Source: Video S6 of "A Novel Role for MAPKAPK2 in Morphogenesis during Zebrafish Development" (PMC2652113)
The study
The authors study epiboly, the early process in which the blastoderm, at the animal pole, spreads and thins over the large yolk cell. They combine genetics, mRNA injection and time-lapse microscopy, and ask about the kinase p38 MAPK and its known target MAPKAPK2.

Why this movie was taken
It tests interference with p38 MAPK in wild-type embryos. The top three rows (12 embryos) were injected with 100 pg of mRNA for a dominant-negative p38a (T181A, Y183F), meant to block p38 function; the bottom row (4 embryos) received a buffer control. All are in one field of view. The images are greyscale and look like transmitted light; no fluorescent marker is mentioned, so grey levels report only how much light passes. For time-lapse filming, the methods describe embryos held in individual chambers in 1% agarose under 3% methylcellulose. Frames are 5 min apart, 111 frames, so about 9 h. The starting stage is not stated, and no clock or scale bar is visible.

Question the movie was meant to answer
How do embryos given dominant-negative p38a develop over this period, compared with buffer-injected controls?

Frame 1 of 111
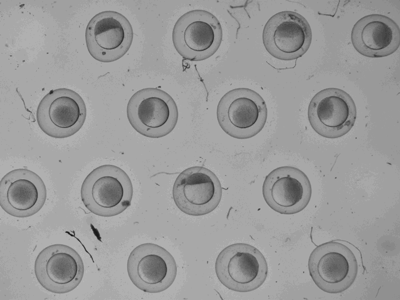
Each embryo is a cap of cells, the blastoderm, sitting on one large yolk cell inside its fluid-filled chorion. The blastoderm has a thin outer epithelium, the enveloping layer, over loosely packed deep cells, with the yolk syncytial layer beneath. In normal epiboly, the yolk domes upward, deep cells intercalate radially and the sheet thins and spreads. Yolk microtubules, and later a contractile actomyosin band near the margin, help draw it to the vegetal pole, enclosing the yolk.

p38 phosphorylates and activates MAPKAPK2, among other targets. The mutant p38a lacks the two activation-loop residues that must be phosphorylated, so it should compete with endogenous p38. The test is whether spreading and yolk enclosure still proceed normally without full p38 activity.

All 16 embryos look intact and are probably at late blastula, around sphere stage. In the two injected embryos lying on their side, the dense, light-scattering blastoderm occupies about the top third of the embryo's height over a clear yolk, with a nearly straight boundary, so epiboly has barely begun, if at all. Many others are seen roughly along the animal–vegetal axis, so their margins cannot be judged. Injected embryos and controls show no evident difference, so any early effect of the mRNA has not visibly altered this architecture.

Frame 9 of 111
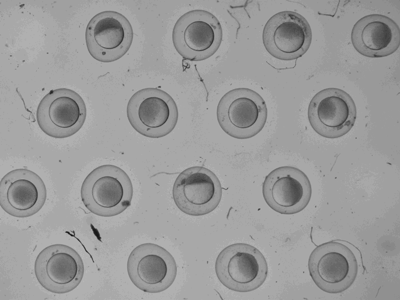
Epiboly begins with doming, in which the yolk bulges up into the blastoderm. It is clear in one injected embryo, the side-lying one of row one: its once nearly straight boundary has become an arch, raised at its centre by about 4% of the embryo's height, while the blastoderm margin has hardly moved. The side-lying embryo of row three still has an almost straight boundary, so it may be slightly behind. This fits passage from about sphere toward dome stage over 40 min; in other work, the first 42 min after sphere roughly correspond to doming (PMC3744077). Doming elsewhere involves radial intercalation of deep cells, with expansion and reduced tension of the overlying epithelium (PMC5364273); these processes are probably at work here but cannot be resolved.

The third control is tilted but partly in profile, and its dense cap narrows toward the animal pole as the margin edges forward, so its yolk is probably rising too. Partial p38 inhibition, if achieved, has therefore not visibly prevented or delayed doming in the row-one embryo, although the tilt rules out exact timing.

The second embryo of row two appears to gain cover over its yolk much faster, but its blastoderm swings from the side toward the line of sight, so the embryo is probably rolling inside its chorion.

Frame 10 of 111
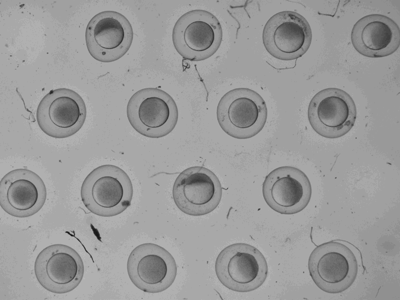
Over these five minutes, no embryo visibly takes a new developmental step. In the side-lying injected embryo of row one, the yolk still arches into the blastoderm; in that of row three, the boundary is at most slightly bowed. Any further bulging or advance of the margin is too small to separate from a refresh of the compressed image at this frame. The second embryo of row two is still rolling, its blastoderm now facing more toward the viewer. The deep cells and enveloping layer are probably still rearranging, but cell movements cannot be resolved at this scale.

This is not evidence of a stall. In normal embryos at about 28 °C, going from dome to 30% epiboly takes roughly 20 to 25 minutes, so one frame should carry the margin only a short way. All 16 embryos remain intact, with no sign of lysis or of the blastoderm detaching from the yolk, and injected embryos and controls still cannot be told apart. Any requirement for p38 in later spreading or yolk closure remains untested at this point.

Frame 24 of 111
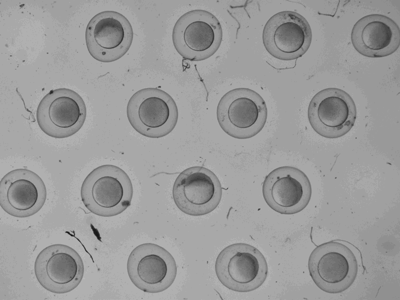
In the two clearest side-lying injected embryos, the blastoderm is thinning as it spreads over the yolk, carrying epiboly beyond doming. Over about 70 minutes the yolk rises further into the blastoderm, the cell layer above it becomes thinner and scatters less light, and the margin advances to roughly the yolk's equator. The change is gradual, without a sudden step. Radial intercalation of deep cells is probably turning thickness into area while the enveloping layer stretches and the yolk syncytial layer advances, but none of these movements is resolved.

The third control, tilted but partly in profile, shows a similar thinning of its dense cap, so spreading is under way with and without the mutant kinase. Its angle prevents a comparison of rates. The two injected embryos look near 40–50% epiboly, roughly the normal pace at 28 °C, although the temperature here is unknown. Any p38 inhibition has therefore not blocked early spreading in them; later yolk enclosure remains untested. All 16 embryos remain intact.

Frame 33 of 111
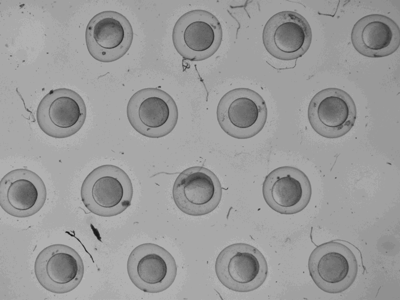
Spreading continues in the two side-lying injected embryos as the blastoderm thins into a shell, but not equally. In the first embryo of row one, the margin passes the equator, advancing by roughly a tenth of the embryo's height in 45 minutes, and the dense cap becomes a narrower arc around a yolk that reaches further toward the animal pole. In the row-three embryo the margin advances only a few per cent and is still just short of the equator. The third control, partly in profile, advances by about 5%, so this range does not separate the groups. Normal embryos also pause near 50% epiboly while marginal cells begin internalizing, forming the germ ring and then the shield; neither structure can be identified here, so that stage is only a guess.

Several other embryos are tilting within their chorions. The first embryo of row three and the first two controls now show the blastoderm more to one side, probably because cell redistribution shifts their balance. The second control thereby reveals a thin arched cap over a domed yolk, similar to the injected embryos, though its tilt rules out a rate comparison. All 16 remain intact.

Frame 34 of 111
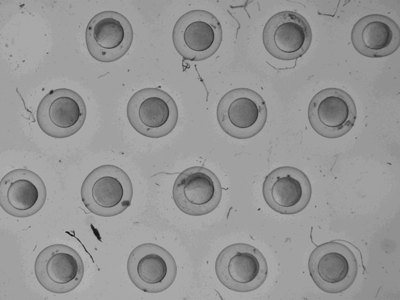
No embryo visibly takes a new step in these five minutes. In the side-lying injected embryos of rows one and three, the thinned blastoderm still arches over the yolk, and its margin shows no measurable advance. The tilted controls likewise keep the same cap profile and orientation.

This does not show that spreading has stopped. In normal embryos at about 28 °C, the margin pauses near 50% epiboly, then resumes at roughly 15% of the yolk's height per hour, or about 1% per frame, too little to detect here. Deep cells may be internalizing or converging meanwhile, but this view cannot show it. Every embryo keeps a smooth, intact outline with no yolk leakage, so the yolk cell and its covering are holding together in both groups. Whether the mutant kinase impairs later epiboly depends on whether the margin moves well past the equator.

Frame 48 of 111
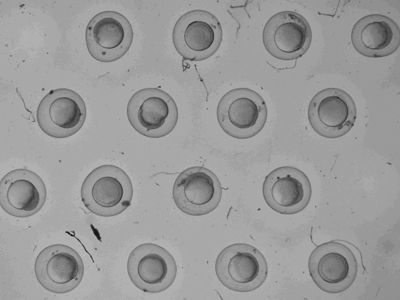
The first sign of premature constriction appears in injected embryos while most margins move slowly. In the fourth embryo of row one, yolk and blastoderm become separated by a notch on one side by about 45 minutes into the interval; it softens but does not disappear. In the second of row two, the yolk is round until the last frame, then the embryo tips and a notch appears where cap meets yolk within five minutes. Actomyosin at the margin may be contracting too early, which p38–MAPKAPK2 signalling might normally restrain; an oblique view could also give this edge.

Slow margin advance alone does not distinguish the groups yet. The side-lying row-three embryo gains only a few per cent over 70 minutes, to just past half cover, but the third control also gains only about 4%, reaching about 60%. Both could be in the pause that normally accompanies germ-ring formation, though temperature is unknown.

Other injected embryos tip over, exposing their profiles: the first of row three early, and the first of row two near the end. Their blastoderms remain thick caps that step out beyond the yolk's outline, as in the fourth of row three. In the first two controls the blastoderm forms a smoother shell, though tilt may contribute. No embryo has lysed.

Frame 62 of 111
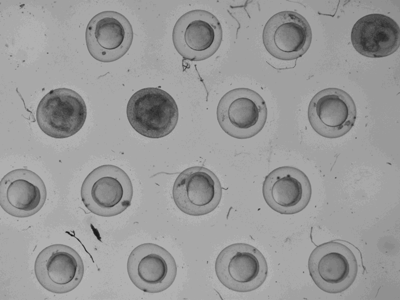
Three injected embryos, the fourth of row one and the first two of row two, constrict and then lyse. The second of row two goes first: within 5 to 10 minutes its marginal notch deepens and squeezes the yolk into lobes. The fourth of row one pinches at about the same time, and the first of row two follows some 15 minutes later. The blastoderm bunches to one side, and about 25 to 40 minutes after pinching the yolk cell ruptures, spilling light-scattering yolk through the chorion.

The controls now diverge. In the third, both ends of the margin creep vegetally, raising cover from about 60% to 70% of the embryo's height; the first rolls, then shows its margin beyond the equator. In the first injected embryo of row one, by contrast, the cap thickens and its margin draws back toward the animal pole late in the interval.

This sequence favours premature constriction over an oblique view. A marginal actomyosin ring probably tightens too early: past the equator it would help draw the margin vegetally, but near the equator it pinches the yolk. Embryos lacking maternal MAPKAPK2 (betty boop mutants) are known to fail similarly, consistent with p38 acting through it, but other lesions do too: loss of Nrz causes premature ring contraction through calcium release (PMC4632309). Actomyosin is not visible here. The other nine injected embryos and all four controls have not lysed.

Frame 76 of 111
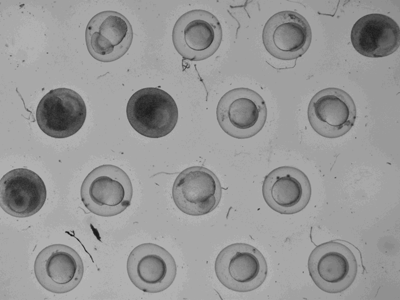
The premature constriction spreads to more injected embryos. In row three, the first embryo pinches within 10 minutes, bunching its blastoderm to one side, and its yolk cell starts to leak some 15 minutes later, clouding the chorion. The third is squeezed into two lobes by about 25 minutes; the first of row one goes from a shallow notch to a deep waist in about 10 minutes. The second of row three follows late, and the fourth of row two may be starting.

Slow spreading followed by rapid collapse suggests that contractile tension builds at a margin still near mid-yolk, probably in actomyosin, until the yolk gives way. The staggered onset shows that much of the variation is in timing, perhaps set by effective mRNA dose.

The controls meanwhile carry out late epiboly. In the first and third, the two ends of the margin converge toward the vegetal pole and the bare yolk between them shrinks to a small cap, without any pinching. The same field and handling therefore allow the margin to pass well beyond the equator. Four injected embryos also remain unconstricted. Among them, the fourth of row three advances its margin much like the controls, while the third of row one still leaves roughly a third to a half of its outline bare.

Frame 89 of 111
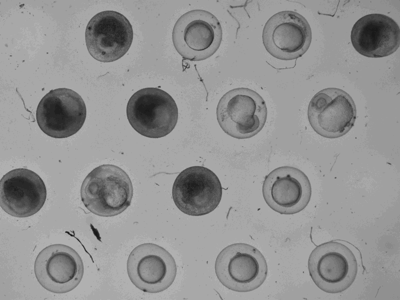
The two groups now reach opposite outcomes: controls enclose their yolk while premature constriction keeps working through the injected group. In the third control, the last bare rim disappears about 30 minutes into this interval, roughly 6.8 hours into the movie; in the first, the margin has narrowed the bare yolk to a small vegetal gap. Neither yolk is pinched, so margin closure near the vegetal pole need not deform it. The other two controls, seen more end-on, show an even shell but cannot be timed.

In the second embryo of row three and the fourth of row two, the waist deepens within about 20 to 35 minutes: the lobe under the bunched blastoderm shrinks while the bare vegetal lobe rounds up. The marginal ring, probably actomyosin, is apparently squeezing yolk out from beneath the cells. The distended, uncovered yolk membrane is a likely weak point; the row three embryo ruptures in the last 10 minutes, about 45 minutes after deep pinching. The first of row one and third of row three, already constricted, rupture within 10 to 20 minutes. The third of row two, round 45 minutes ago, elongates and then pinches.

Seven injected embryos have lysed, two are constricted and three remain unpinched. Of those three, the fourth of row three has nearly enclosed its yolk, whereas the third of row one still has a large bare area.

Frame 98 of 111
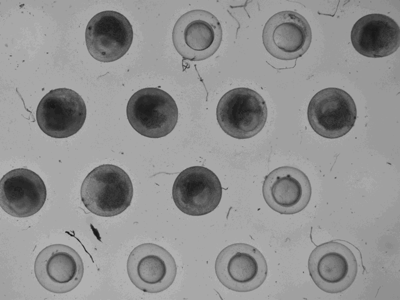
The last two constricted injected embryos lyse, so every embryo seen to pinch has now lost its yolk cell. The fourth of row two ruptures within 10 minutes. In the third of row two, the waist holds for about 15 minutes, then the uncovered yolk lobe frays on the side away from the blastoderm, and yolk clouds the chorion within another 10 minutes. The cell-covered lobe stays recognizable, supporting the idea that squeezed yolk overloads the bare yolk membrane, rather than the blastoderm dying first. Released yolk keeps darkening in both, and in the second of row three, probably because its proteins precipitate in the chorion fluid.

The first control closes its last vegetal gap within about 5 minutes, at roughly 7.4 hours, so both controls seen in profile have now apparently enclosed their yolk. Their pace from a sphere-like stage is close to, or somewhat slower than, that of normal embryos at 28 °C. Nine of 12 injected embryos have lysed. The other three are not equivalent: the fourth of row three covers its outline at about the same time as the first control, the second of row one has only a thin bare stretch left, and the third of row one lags with yolk still exposed. They may have received less effective mRNA.

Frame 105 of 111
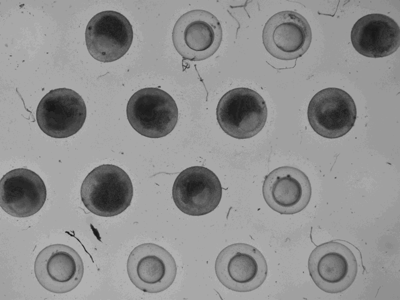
No further embryo lyses in these 35 minutes. The ruptured embryos keep breaking down: in the second embryo of row three, dense granular material spreads from the collapsed mass into the clearer side of the chorion, fastest over the first 25 minutes. In the third of row two, it regroups within about 15 minutes around a paler rounded lobe, possibly the remaining cell-covered part; a similar remnant in the first of row one loses its outline. These changes fit passive dispersal, settling and precipitation of yolk protein once the membrane is gone, rather than active cell movement.

The three surviving injected embryos have no constricting waist and their margins are still advancing where yolk was exposed. The second of row one has almost lost its bare rim, well over an hour after the controls, and the third of row one creeps forward but remains uncovered on one side. Both therefore look delayed rather than unaffected, while the fourth of row three stays enclosed. One could still fail late.

The four controls stay intact, with an even shell around the yolk and little further change, as expected once epiboly is over. At about 8.7 hours, an embryo kept at 28 °C from sphere stage should be forming somites, yet no body axis is evident; orientation may hide it, or development may be slower.

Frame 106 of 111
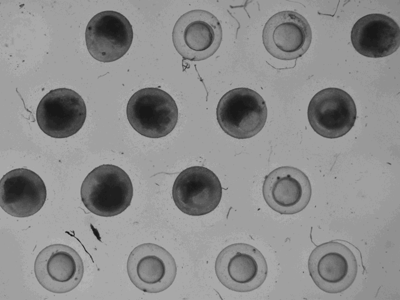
Neither the living nor the lysed embryos visibly take a new step in these five minutes. None of the three surviving injected embryos or four controls develops a constricting waist, so their yolk cells are still holding together. The nine ruptured embryos look darker and less grainy inside, but the whole field, empty background included, darkens in the same frame, so this is an image-compression effect, not a new burst of yolk precipitation. Their chorions remain whole and hold the spilled yolk inside.

The split therefore stands at nine of 12 injected embryos lysed against none of four controls. With so few controls this is suggestive, but it agrees with the pinching that came before each rupture, and with the first and third controls having enclosed their yolk without pinching. One quiet frame cannot show whether the survivors have escaped for good. Two of them now show a continuous cellular rim around the yolk, but the third of row one still leaves part of its yolk exposed.

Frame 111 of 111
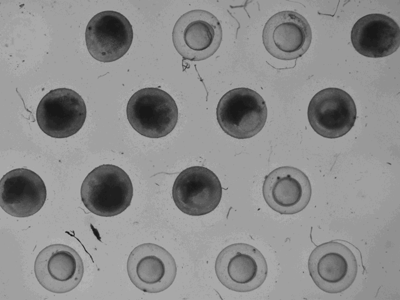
The outcome holds to the end of the movie: no further embryo pinches its yolk or lyses in these 25 minutes. Nine of 12 injected embryos have lost their yolk cells, against none of four controls. Inside the intact chorions most spilled yolk is settled, though in the first embryo of row one dark grains still spread into the paler side.

The three surviving injected embryos still lack a constricting waist. In the second of row one, a crescent between yolk and outer edge becomes thicker and sharply bounded, perhaps embryonic tissue turning into profile, but this view cannot identify it. The third of row one still has exposed yolk, so its epiboly is late or incomplete. The first control shifts within its chorion and shows a thicker layer on one side, perhaps the forming axis.

Overall, doming and early spreading proceed despite the mutant kinase; then, in most injected embryos, the margin constricts with much of the yolk bare and the yolk bursts, whereas the two controls seen in profile carry the margin on to enclose the yolk. This suggests p38, probably through MAPKAPK2, restrains marginal contraction until the blastoderm has advanced. Buffer does not control for mRNA load, however, neither kinase activity nor actomyosin is visible, and blocking yolk-membrane endocytosis also gives arrest near 50%, constriction and bursting (PMC8585776).

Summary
In zebrafish epiboly, deep-cell intercalation thins the blastoderm while the enveloping layer and yolk syncytial layer spread over the yolk; marginal actomyosin later helps close it. All 16 embryos begin intact, near sphere stage. By about 40 min one side-lying injected embryo domes clearly and a tilted control appears to; a second injected embryo follows. By about 1.9 h the injected blastoderms reach 40–50% cover, and the control also thins.

Between about 2.7 and 3.9 h the margin moves slowly in a side-lying injected embryo and in a control alike. The groups then part. The first marginal notch appears at about 3.5 h, and from about 4 h injected embryos pinch, within about 10 minutes in the fastest cases. Their blastoderms bunch to one side, yolk is squeezed into a bare lobe, and the yolk cell ruptures, usually within an hour. Three have lysed by about 5.1 h, seven by 7.3 h and nine by 8.1 h. Meanwhile the two controls seen in profile advance their margins without pinching and apparently enclose the yolk at about 6.8 and 7.4 h. The contractile force in injected embryos is probably a marginal actomyosin ring tightening too early, though it is not visible. Of the three injected survivors, one closes with the controls, one later, and one is still partly uncovered at about 9.2 h.

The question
Embryos given dominant-negative p38a begin epiboly, but most fail midway: nine of 12 lyse, against none of four controls. The yolk is pinched at the margin while much of it is still bare, then bursts, whereas controls one and three complete yolk enclosure. Frames 9 and 24 show early spreading, 48 the first notches, 62 to 98 constriction and lysis alongside control closure, and 111 the outcome.

The movie answers the question in large part. Survival and yolk enclosure clearly differ, but tilt limits rate comparisons, two controls are nearly end-on, controls are few, and buffer does not control for mRNA load. The result suggests p38 is needed for mid-epiboly; kinase inhibition and a MAPKAPK2 link are not shown.

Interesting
First, pinching starts hours apart among injected siblings, and three escape, two of them with late or incomplete closure. Differences in effective mRNA dose could set both the delay and when contraction passes a threshold. The spread is clear; its cause is a guess. Co-injecting a fluorescent tracer, titrating the mRNA and measuring MAPKAPK2 phosphorylation would test it.

Second, constriction moves yolk toward the uncovered side before rupture, most clearly in the third embryo of row two, where the bare lobe frays while the cell-covered lobe remains recognizable. Bare yolk membrane may be the mechanical weak point. I am moderately confident of the sequence, less of the mechanism. Imaging membrane and myosin reporters, laser-cutting the ring or mildly inhibiting myosin should show whether tension causes rupture.

Third, several embryos, controls included, turn from end-on to side view around 2.7 to 4 h. Cell redistribution may shift their centre of mass. Turning is likely real, its cause uncertain, and the chorion may contribute. Comparing free and agarose-restrained dechorionated embryos from the side would test this and give margin position in every embryo.

